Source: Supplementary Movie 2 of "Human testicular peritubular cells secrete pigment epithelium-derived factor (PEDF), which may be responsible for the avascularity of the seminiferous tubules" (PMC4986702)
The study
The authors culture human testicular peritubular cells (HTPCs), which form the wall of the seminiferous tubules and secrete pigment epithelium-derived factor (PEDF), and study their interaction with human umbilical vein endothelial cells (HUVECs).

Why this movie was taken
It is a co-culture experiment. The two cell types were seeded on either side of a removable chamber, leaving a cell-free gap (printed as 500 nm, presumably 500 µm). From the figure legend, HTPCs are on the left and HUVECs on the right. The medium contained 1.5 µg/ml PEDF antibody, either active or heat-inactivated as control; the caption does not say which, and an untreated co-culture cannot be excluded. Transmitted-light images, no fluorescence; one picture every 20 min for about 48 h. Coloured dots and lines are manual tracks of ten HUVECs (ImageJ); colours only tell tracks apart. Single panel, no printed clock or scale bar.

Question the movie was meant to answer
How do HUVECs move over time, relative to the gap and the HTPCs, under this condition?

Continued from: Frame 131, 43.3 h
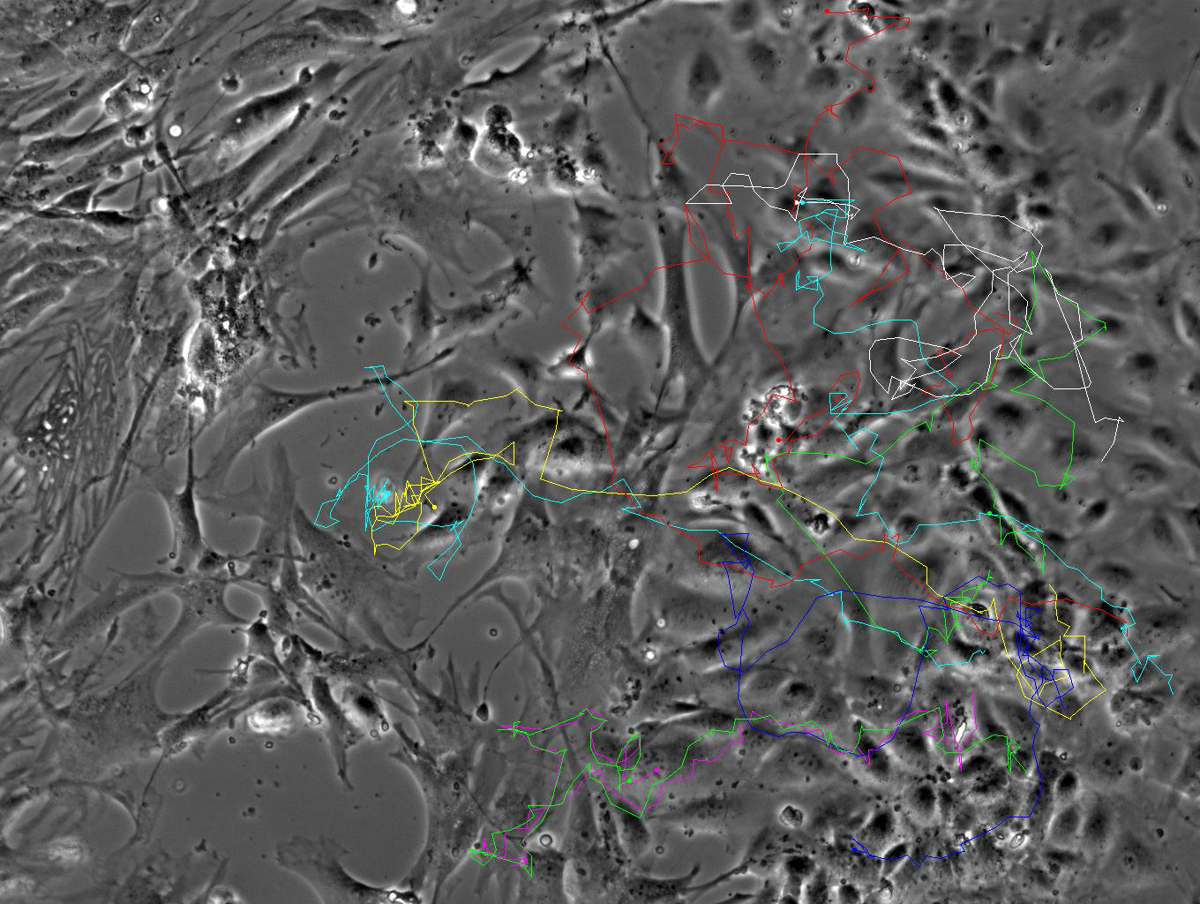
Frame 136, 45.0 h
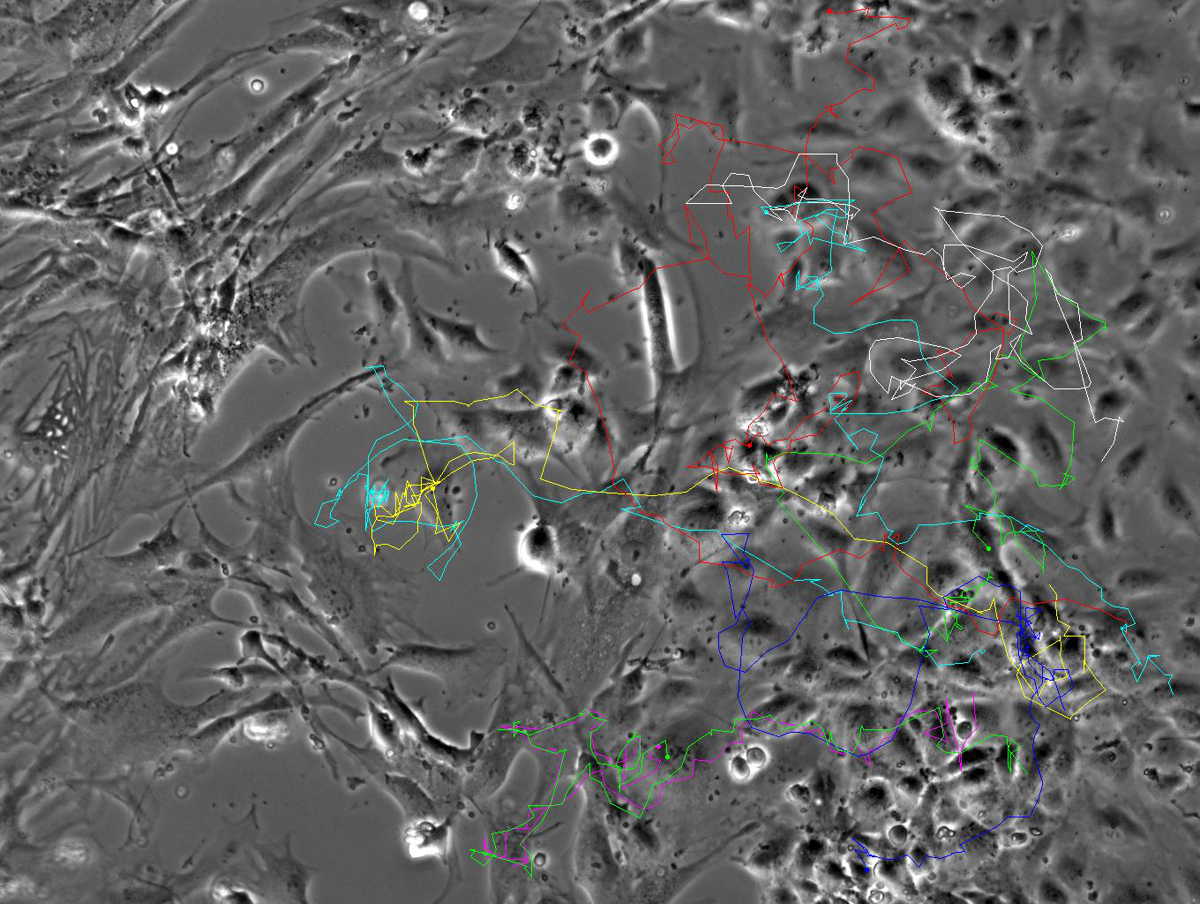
The contact zone keeps coming apart under tension, while the HUVECs behind it still divide and make no common advance. In the upper gap a broad spindle narrows by 44.0 h into a thick, refractile rod and stays so, having lost lateral grip but still tethered near its ends; it could be either cell type. Short, separate cells lie in the bare space beside it, and more substrate opens below the escapee's group by 45.0 h.

An untracked HUVEC near the upper tracks rounds at 44.3 h, is two-lobed at 44.7 h and flat again by 45.0 h, a fast, clear division. Paired round cells near the twice-tracked cell at 45.0 h suggest another. The newly rounded cells near the upper contact and below the escapee may be mitotic or detaching.

The central clump's globules shrink to dark granules, fitting partial death, although neighbours persist. The beaded masses near the upper contact flatten and spread out, so at least some were probably contracted rather than dying. Tracks mostly jitter, and the antibody condition stays unresolved.

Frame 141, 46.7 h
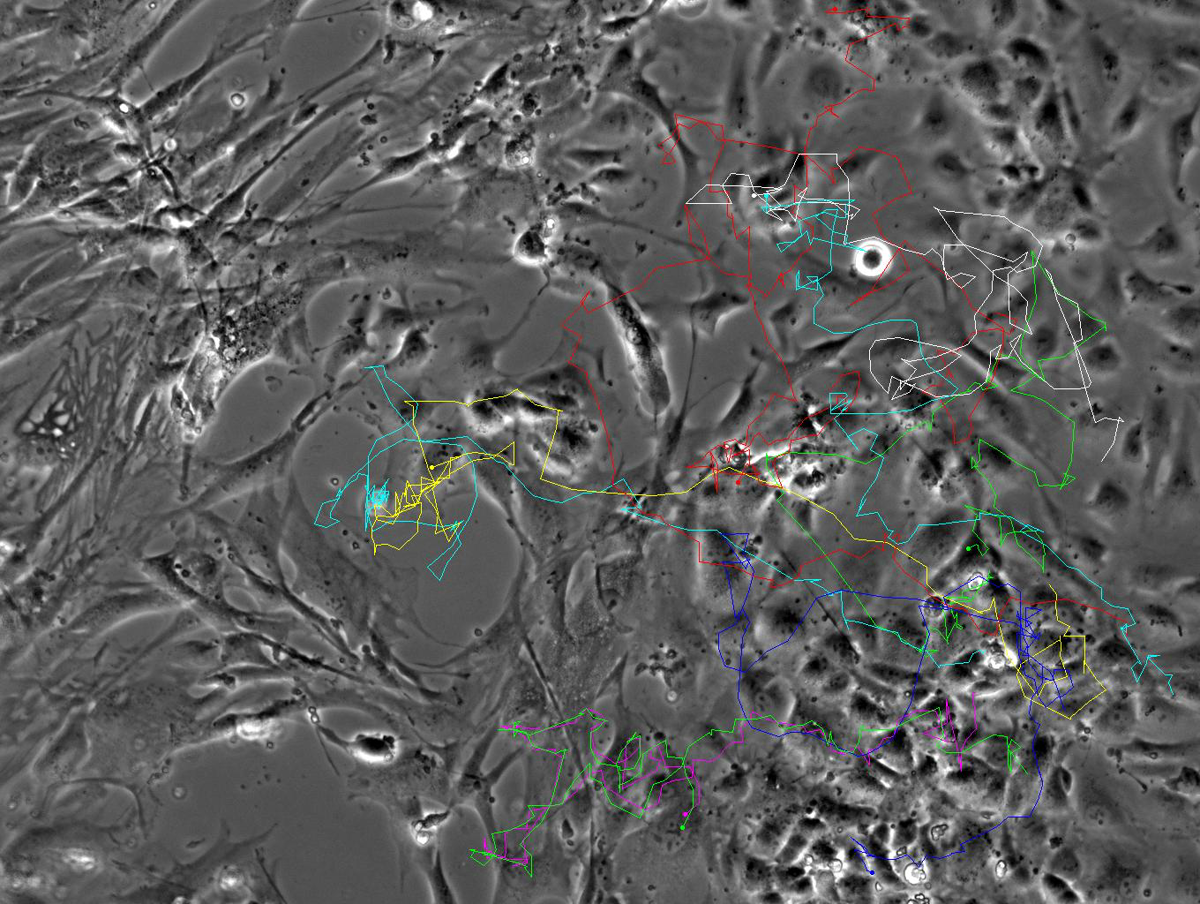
The contact zone partly re-covers, so the opening described at 45.0 h is not one-way. Cells spread back over much of the bay along the upper HTPC border and beneath the escapee's group, where a long thin process now edges the remaining hole. The refractile rod dims, tilts and widens from 46.0 h, so it was a contracted but living cell regaining grip. Beside it, fine spindles stretch across bare substrate by 46.7 h.

The round cell below the escapee flattens by 45.7 h without a visible two-lobed stage, and the one near the upper contact vanishes by 45.3 h, probably detached. The paired cells near the twice-tracked cell are no longer round by 45.3 h, which fits a completed division. An upper HUVEC rounds in place from 46.3 h, perhaps entering mitosis.

Tension instead shifts rearward: the lower rear HUVECs draw into a tightly packed, bright-edged patch from about 46.0 h, while the central clump stretches into a strand. The twice-tracked cell slides along the front, others jitter, and PEDF's role stays unresolved.

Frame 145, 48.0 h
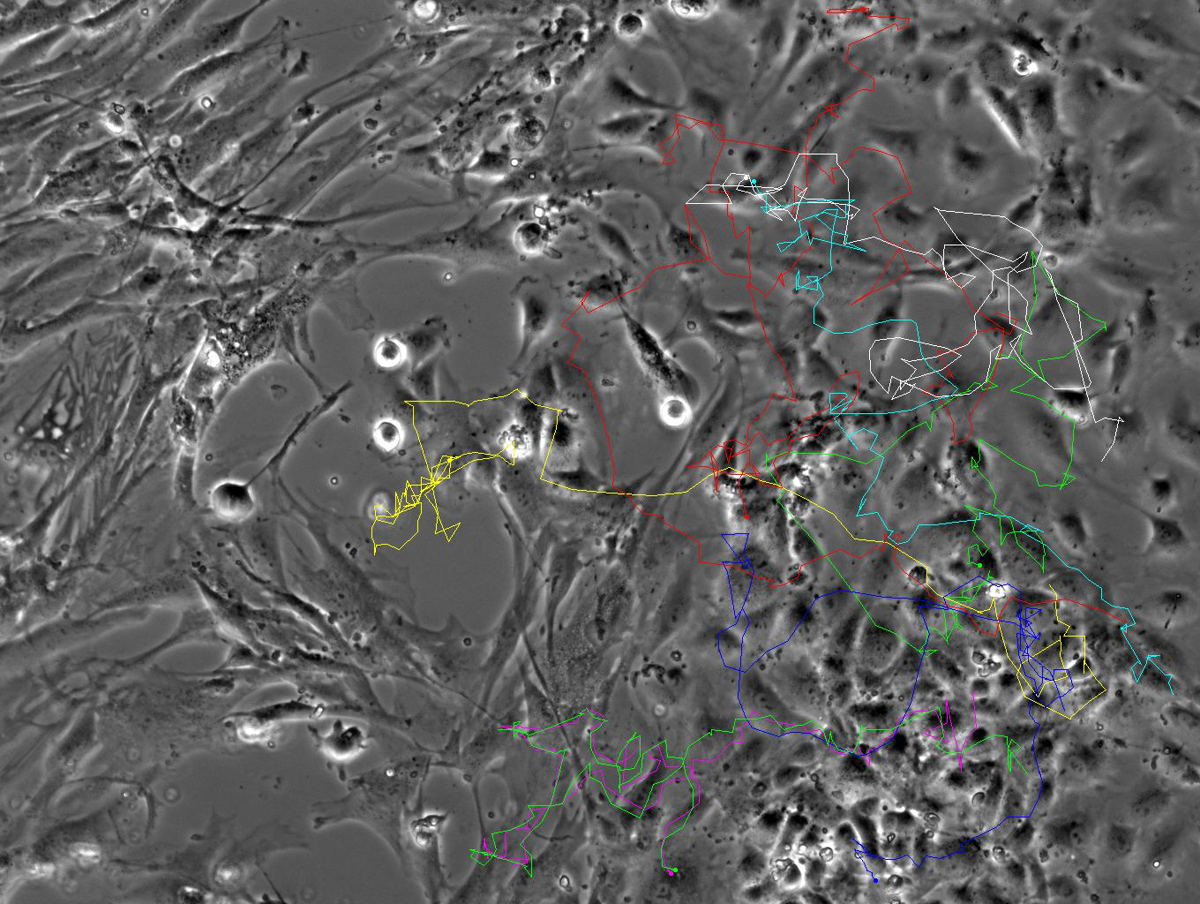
The patchy contact zone loses its cover again, ending the re-spreading seen at 46.7 h. Until 47.7 h, thin cells and a curved process still bridge the bay along the upper HTPC border, although one cell there is already round at 47.3 h and no longer so at 47.7 h. At 48.0 h, two bright round cells lie there, the curved cell has balled up on a retracted tail, and the openings merge. Another cell rounds beside the former rod, which thins into a spindle. Several cells rounding within 20 min suggests weak adhesion or shared stress, although some may be mitotic.

Behind the front, the lower rear HUVECs partly flatten at the patch's upper side, while the central clump tightens, then stretches into a new strand. The rounded upper HUVEC is no longer round by 47.3 h, with no two-lobed stage seen, so its division is unconfirmed. The twice-tracked cell slides along the front. The leader's track is no longer drawn, but the pale body it followed is still in place, hardly displaced since about 38 h, which suits a dead or detached remnant better than a crawling cell.

Overall, HUVECs crossed the gap, met the HTPCs, then mainly rearranged. That argues against complete restraint, but without knowing the antibody condition, PEDF's role stays unresolved.

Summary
HUVECs invade bare substrate by extending lamellae and pulling forward, loosely coupled to neighbours, while HTPCs reach toward them with long spindle processes. HUVECs first re-spread (by 0.7 h) and move without shared direction until about 3.3 h. They then advance as a joined sheet, at about 20–25 µm/h if the gap was 500 µm, mainly by migration and flattening. Divisions add cells and reach the front itself, where the leader divides at 7.7–8.3 h. The populations touch in the lower gap by about 11.7 h; HUVECs reduce the upper gap to pockets by 16.7 h and the middle closes by 18.7 h. The leading daughter reaches the HTPC border near 15.3 h and doubles back, and shared direction fades. HTPCs also divide (28.7–29.3 h) and abruptly contract, opening holes away from HUVECs (14.3 and 15.0 h). From about 20 h the HUVECs circulate, divide and bunch within a crowded layer, probably because contact and lost space limit advance. Clusters form and largely disperse (28–43 h), with no evident tubes. From about 37.7 h parts of the contact zone reopen, re-cover at 46.7 h and open again at 48.0 h, as several cells round. Changing tension and adhesion are probable causes.

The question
Partly answered. The tracked HUVECs start with little common heading (0–3.3 h), gain a gapward bias (about 5–14.7 h), cross to the HTPCs, then lose that bias (15.3–23.7 h). The 13.3 h frame shows long, roughly parallel gapward tracks, especially in the lower half, while upper tracks loop. By 29.3 h the leader circles at the contact and others have turned back; by 40.3 and 48.0 h the paths are tangled, with little net progress. HTPCs therefore do not prevent HUVEC approach or contact here. The ten tracks are fewer than ten cells: two follow one cell from about 5 h, and the leader's sits on a nearly motionless pale body from about 33 h.

Whether PEDF slows the HUVECs cannot be judged. In the paper's other co-culture movie, whose condition is also unknown here, the HUVEC margin advances at a similar early pace (to about 6 h) and the populations also meet, by about 10 h. There the tracks reach only about half way across the starting gap before turning, against nearly nine tenths here. That difference could reflect the antibody, but HTPCs there advance farther and the starting gap is narrower. These are single fields.

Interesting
1. HUVECs gather into cords, knots and mounds that mostly loosen (28.3–43.3 h). They may be beginning network-like assembly without stabilizing it, or simply contracting under stress. The clustering is clear, its meaning uncertain. Test with VE-cadherin and lumen staining, myosin inhibition and HUVEC-only cultures.

2. The lower tracked pair is one cell with two touching nuclei (clear from 5.7 to 18.7 h). It migrates normally, balls up at 25.3–26.0 h and probably divides; the tracked product then has one large nucleus. Multinucleated endothelial cells are known in human aorta (PMC8835708). Both nuclei may have shared one mitosis and given polyploid daughters. The shared cytoplasm is clear, the division probable, the ploidy a guess. Test with labelled histone, membrane dye and DNA content.

3. The bay beside the HTPC border reopens late, and several cells there round at 48.0 h. HTPC contractility, local matrix loss, or culture stress could weaken adhesion. The opening is clear, its cause unknown; HTPC-side openings away from HUVECs, including one torn within 20 min at 15.0 h, favour a contractile contribution. Test with cell-type labels, traction microscopy, viability dyes, medium renewal and HTPC-only cultures.

